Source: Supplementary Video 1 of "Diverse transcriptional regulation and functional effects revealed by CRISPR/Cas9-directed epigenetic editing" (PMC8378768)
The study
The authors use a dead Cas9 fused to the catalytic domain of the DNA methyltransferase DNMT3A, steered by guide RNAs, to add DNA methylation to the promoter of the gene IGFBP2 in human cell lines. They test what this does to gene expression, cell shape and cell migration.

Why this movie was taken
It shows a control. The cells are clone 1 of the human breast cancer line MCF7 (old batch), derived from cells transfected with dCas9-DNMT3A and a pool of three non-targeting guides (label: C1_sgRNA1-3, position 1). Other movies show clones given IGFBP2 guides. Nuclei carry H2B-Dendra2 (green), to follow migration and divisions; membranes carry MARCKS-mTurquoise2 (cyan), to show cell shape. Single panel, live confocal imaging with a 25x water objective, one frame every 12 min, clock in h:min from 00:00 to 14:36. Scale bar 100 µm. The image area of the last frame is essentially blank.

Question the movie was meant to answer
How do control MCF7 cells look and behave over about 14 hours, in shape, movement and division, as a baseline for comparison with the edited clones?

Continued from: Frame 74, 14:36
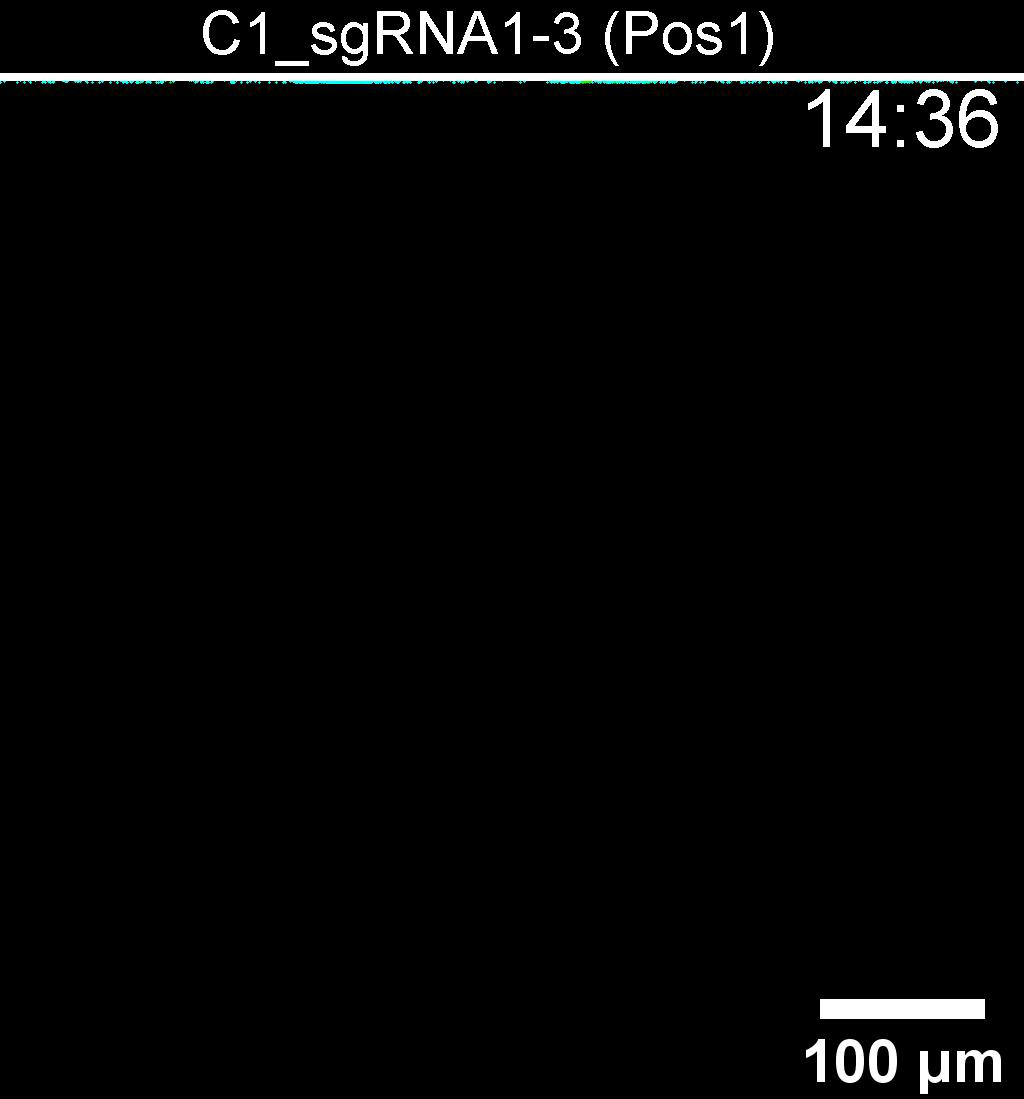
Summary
MCF7 cells in this control clone hold together through cell-cell contacts, divide, and fit their daughters back into the sheet while free margins protrude and contract. MARCKS-mTurquoise2 shows straight shared borders and ruffled free edges; H2B-Dendra2 follows nuclei and mitosis. One central-island cell formed a metaphase-like plate at 00:24–00:36, and its daughters had rejoined the sheet by 01:48. Three more divided there between about 03:36 and 06:00, and two probably followed, one near the cleft by 07:48 and one at the outer margin by 09:24. The island's nuclei rose from 17 to 23. A smaller island had a division at 11:48–12:48, and the top cluster probably one at about 01:24.

A gap in the central island widened, then its outer bridge gave way by 06:12, probably under tension. The upper part repeatedly contracted and spread, forming an ordered cobblestone by 11:36, but the cleft remained at 14:24. Contacts in small groups repeatedly broke and reformed.

One cell left the lower-right cluster within the first hour, trailing a tether that was released by 04:24. It then repeatedly changed shape and direction, yet its nucleus lay about 115 µm from its start at 12:48. No cells can be assessed at 14:36.

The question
The movie answers this partly. Control cells mainly live in cohesive islands with straight borders (00:00, 12:48), and their junctions can fail locally (09:00, cleft). Movement is mostly local rearrangement; the escaping cell shows that single cells can travel, with poor persistence (03:24, 09:00, 12:48). Division is regular: five are supported by chromatin and shape, three more mainly by shape or nuclear number, and the central island gained six nuclei in about ten hours without visible loss (04:48, 09:48, 12:48). Focal changes, edge crossings and 12-min sampling could hide more, so this is not a rate for the whole clone. One position in one clone is a limited baseline. It cannot show how IGFBP2-targeted clones differ, and 14:36 contributes nothing.

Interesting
1. Two adjacent nuclei share a broad, faint lamella and move together throughout (03:24, 09:00, 12:48). This could be one binucleate cell, from failed cytokinesis or fusion; its origin was not seen. I am fairly confident, but a weakly labelled border could be missed. Junction staining, z-stacks and DNA-content measurement would test it.

2. The cleft opened after several divisions close to it and then stayed open for about eight hours while cells beside it remained active. Mitotic rounding may have weakened the bridge, and tension may outweigh new adhesion across it. The order and persistence are clear; the cause is a guess. Laser ablation, E-cadherin imaging, mild myosin inhibition and blocking mitotic entry could test it.

3. The escaping cell lost its tether but did not resume sustained directed movement, and several protrusions coincided with a stall at 12:48. Competing fronts may limit persistence. I have moderate confidence, from one cell. Tracking many single cells with a Rac activity sensor, then locally activating Rac to impose one front, would test it.

